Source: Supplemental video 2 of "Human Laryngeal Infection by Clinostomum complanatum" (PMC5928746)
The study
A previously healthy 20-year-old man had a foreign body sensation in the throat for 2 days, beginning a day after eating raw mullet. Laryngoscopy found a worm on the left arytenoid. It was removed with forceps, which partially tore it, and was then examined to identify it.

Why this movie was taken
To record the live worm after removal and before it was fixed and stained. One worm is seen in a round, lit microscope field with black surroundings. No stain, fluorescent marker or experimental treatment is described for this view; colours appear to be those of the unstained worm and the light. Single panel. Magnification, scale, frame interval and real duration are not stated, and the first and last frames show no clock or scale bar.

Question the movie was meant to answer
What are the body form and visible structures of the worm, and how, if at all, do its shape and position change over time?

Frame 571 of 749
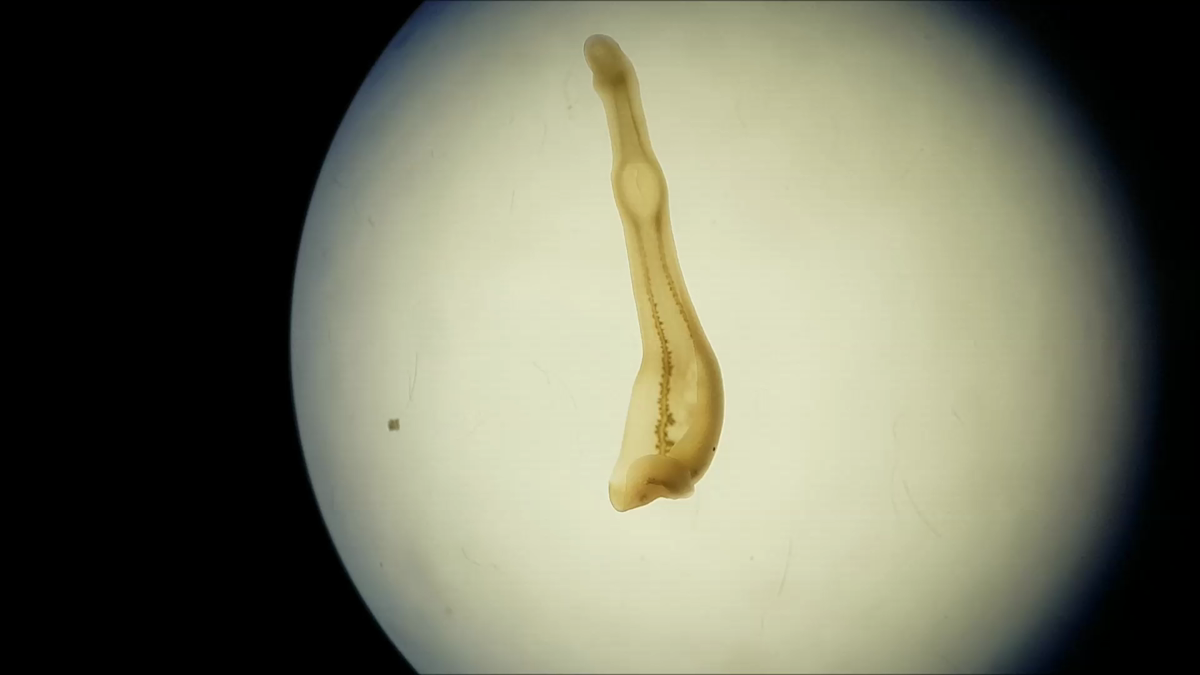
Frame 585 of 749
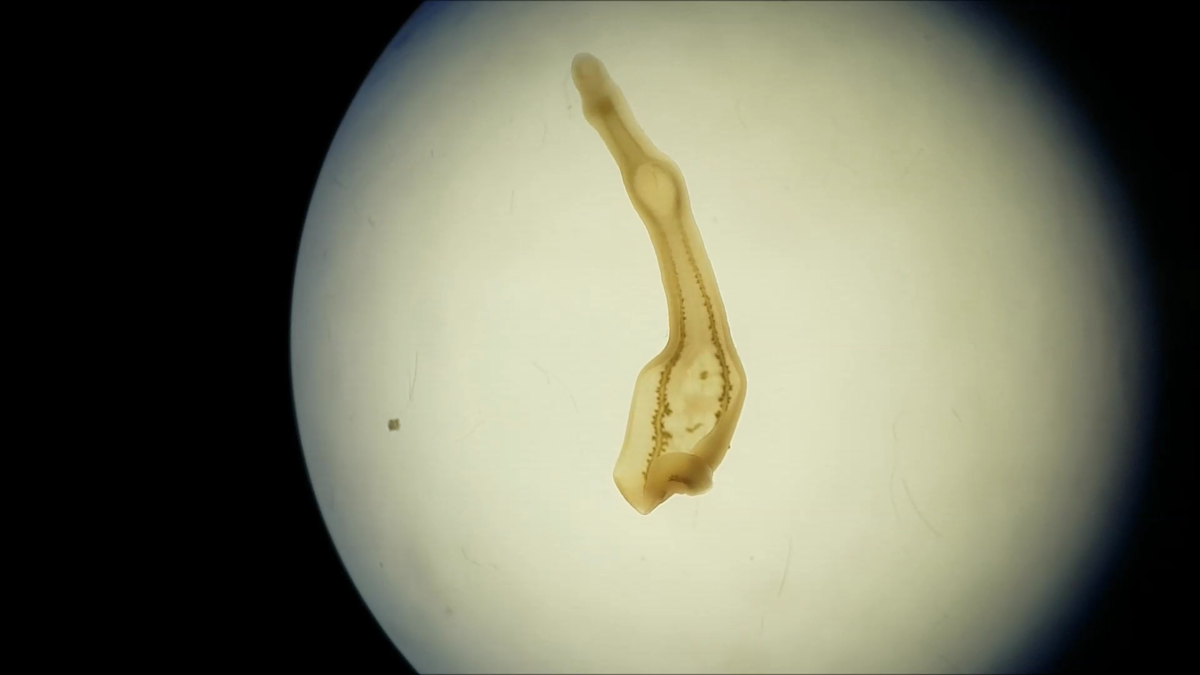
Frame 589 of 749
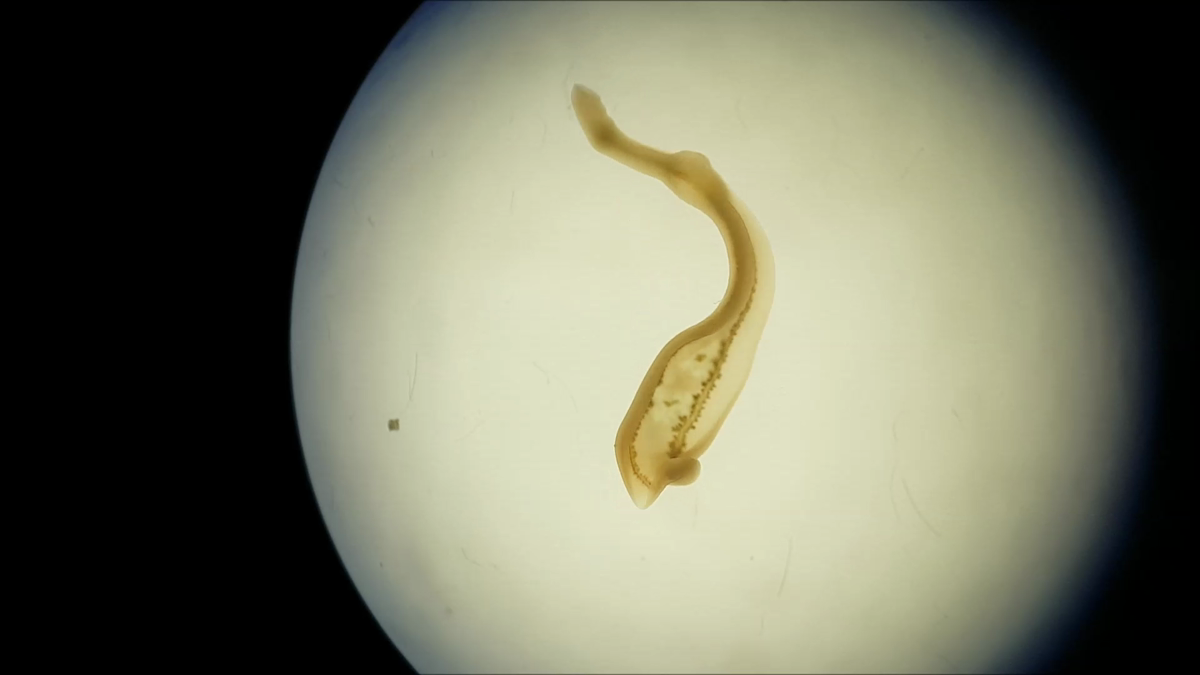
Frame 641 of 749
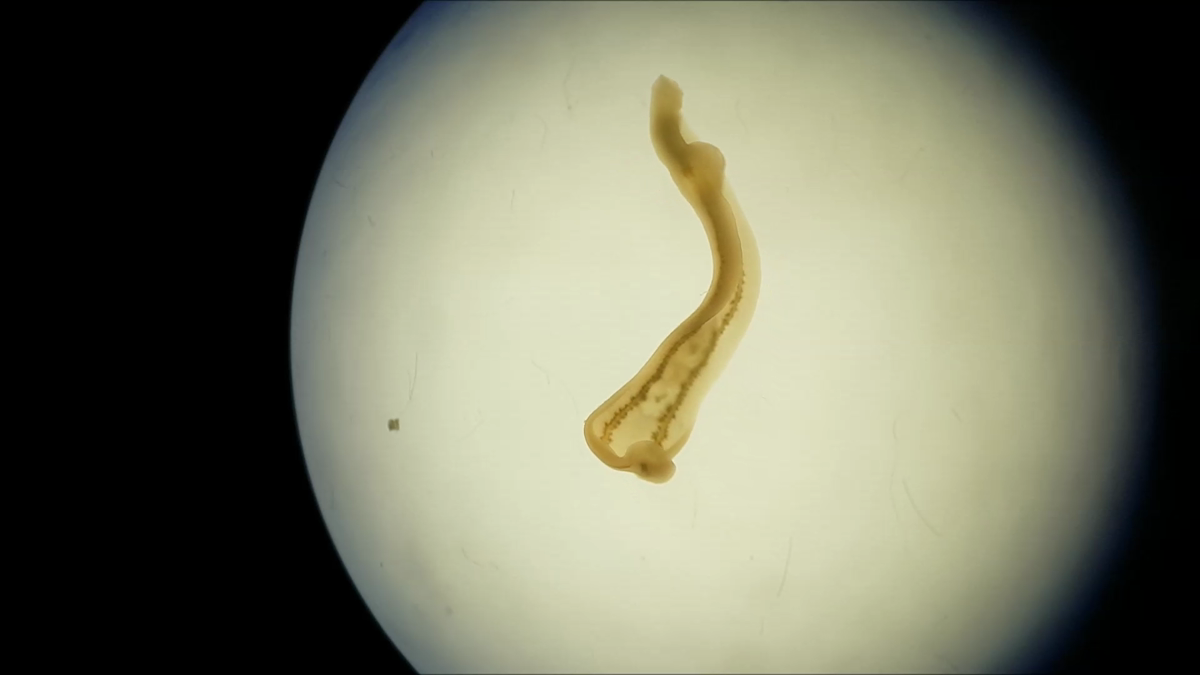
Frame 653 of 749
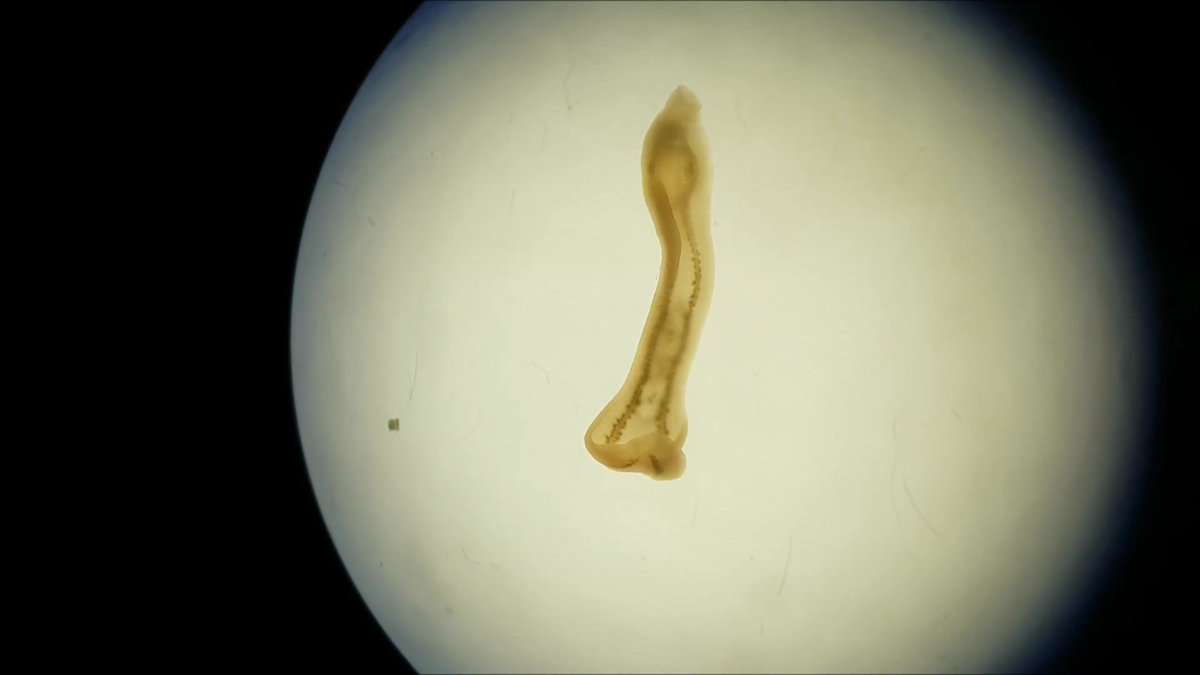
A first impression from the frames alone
The body twists by roughly a quarter turn, and the bend is probably partly dorsal rather than purely sideways. At 599-620 the ventral sucker appears in profile as a knob on the convex side of the neck, while the hind trunk still shows its broad face with both caeca and the pale bodies. The front must therefore be rotated relative to the rear. Because the sucker marks the ventral side, a knob on the outer curve means the neck is arched toward its back. My earlier notes credited the intact-flank longitudinal muscles. Oblique fibres for torsion plus dorsal longitudinal fibres fit better. By 653 the sucker has turned back toward the viewer. The muscle groups are inferred from shape.

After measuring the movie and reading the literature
Throat fluke twists its neck while bending
Once in this movie, a torn fluke from a man's throat swings its front end round until its belly sucker is seen from the side while its rear still shows a broad face, so the neck is twisted by an amount that one camera can only place at roughly 40 to 90 degrees.

This is one event in one torn, unstained throat fluke, Clinostomum complanatum. Two tests that would settle the claim cannot be run: there is no second view to measure the angle, and no muscle stain.

The claim was that the body twists by about a quarter turn between the ventral sucker and the hind trunk, and that the bend is partly toward the back. The twist is there. In straightened images the sucker is a pale ring in the middle of the body at 571-585, a knob on the outer side of the curve at 591-639, and a ring again by 655-663. In an even sample of 125 frames the knob appears in 10, all in this one event. The brightness across that level changes from a bright to a dark centre and the forebody narrows. The oral end opens toward the same side. Behind, the trunk keeps its broad face and both caeca, and the folded flank edge crosses the neck obliquely. There is no splice, and the stage does not move.

Several measurements limit the claim. The trunk is not a fixed reference: its folded side switches and its caeca shift, and caecal spacing proved useless as a gauge of roll. The net twist is therefore put at 40-90 degrees, by inference. Near the sucker the concave side is the back, by some 20-35 degrees at 591-627, but this bend is gone at 635-639 while the sucker is still in profile. Further back, where most of the bend lies, the outer side is the right flank, so the bend there is sideways or oblique. The tip bends toward the belly.

A bend to the other side at 271-313, with a folded flank, leaves the sucker a ring. It is one comparison, in a shorter worm, and not matched for local bend; it suggests, but does not prove, that folding plus bending is not enough.

Cause is untested. Diagonal fibres and extra forebody muscles are mapped in other trematodes and proposed to give this region its agility (PMC4571110), but unequal longitudinal contraction, fluid or partial sticking could contribute. The tail tip does move.

The paper prints this pose as Figure 1B, with arrows on both suckers, without mentioning twist; the other movie cannot test it. What remains is a description of ordinary fluke agility, of modest interest.

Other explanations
1. Whole-body roll with no twist. Against: broad rear with both caeca at 599-611 while the sucker is in profile. For: the trunk's folded side switches and its caeca shift, so partial roll is possible. As whole cause 0.06.
2. Sucker pushed sideways while still facing the camera. Against: ring lost, oral opening turned to the same side. For: some of the knob measure is symmetric widening. 0.05.
3. Flank folding or curling that mimics twist. For: folding is plainly present. Against: in 1 comparison episode (271-313, net bend 126-144 degrees, flank folded) the sucker stayed a ring. This is one imperfect control: the worm was shorter and less stretched, and net bend is not matched because the event at 601 has counter-bends (net 62 degrees). As whole cause 0.1; as contributor very likely.
4. Passive turning by fluid, touch or a stuck tail. No tool is seen, the stage is still, and the tail tip moves about 26 px up and 25-30 px sideways between 583 and 601, so it is not fixed at one point; fluid and partial adhesion remain open. This concerns cause, not twist. 0.15.
5. Splice or playback fault: excluded for practical purposes.

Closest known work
Nearest: PMC4571110 (opened in passages). Phalloidin maps of ten trematodes show circular, longitudinal and diagonal fibres, in most species better developed in front of the ventral sucker, plus extra groups proposed to give diverse movements of the forebody and suckers. Same: a mobile forebody set apart from the trunk. Differs: anatomy, not filmed twist; the returned passages do not include Clinostomum or torsion. PMC5928746 (opened): same worm and pose, twist unmentioned. PMC10238026 (passages): C. complanatum with active motility in the larynx, no shape analysis. PMC4078730 (passages): Clinostomum morphology, no live movement in passages returned. PMC4345721 could not be opened. Ten searches gave no paper describing this twist; they match titles and abstracts only. Left as new: only a description of one twisted posture in one live C. complanatum.

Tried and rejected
Caecal spacing as a roll gauge for the trunk: untwisted 663 gives a similar ratio. Fold-edge tracing in all frames: jumps to caeca. First concave-edge calculation gave missing values and was redone. End-to-end bend as a matched control: opposing bends cancel in the twist event. Third debris patch: contains the worm. Several crops cut off the right side of the worm and one was overexposed, so straightened images were used. Any muscle assignment from silhouettes was rejected.

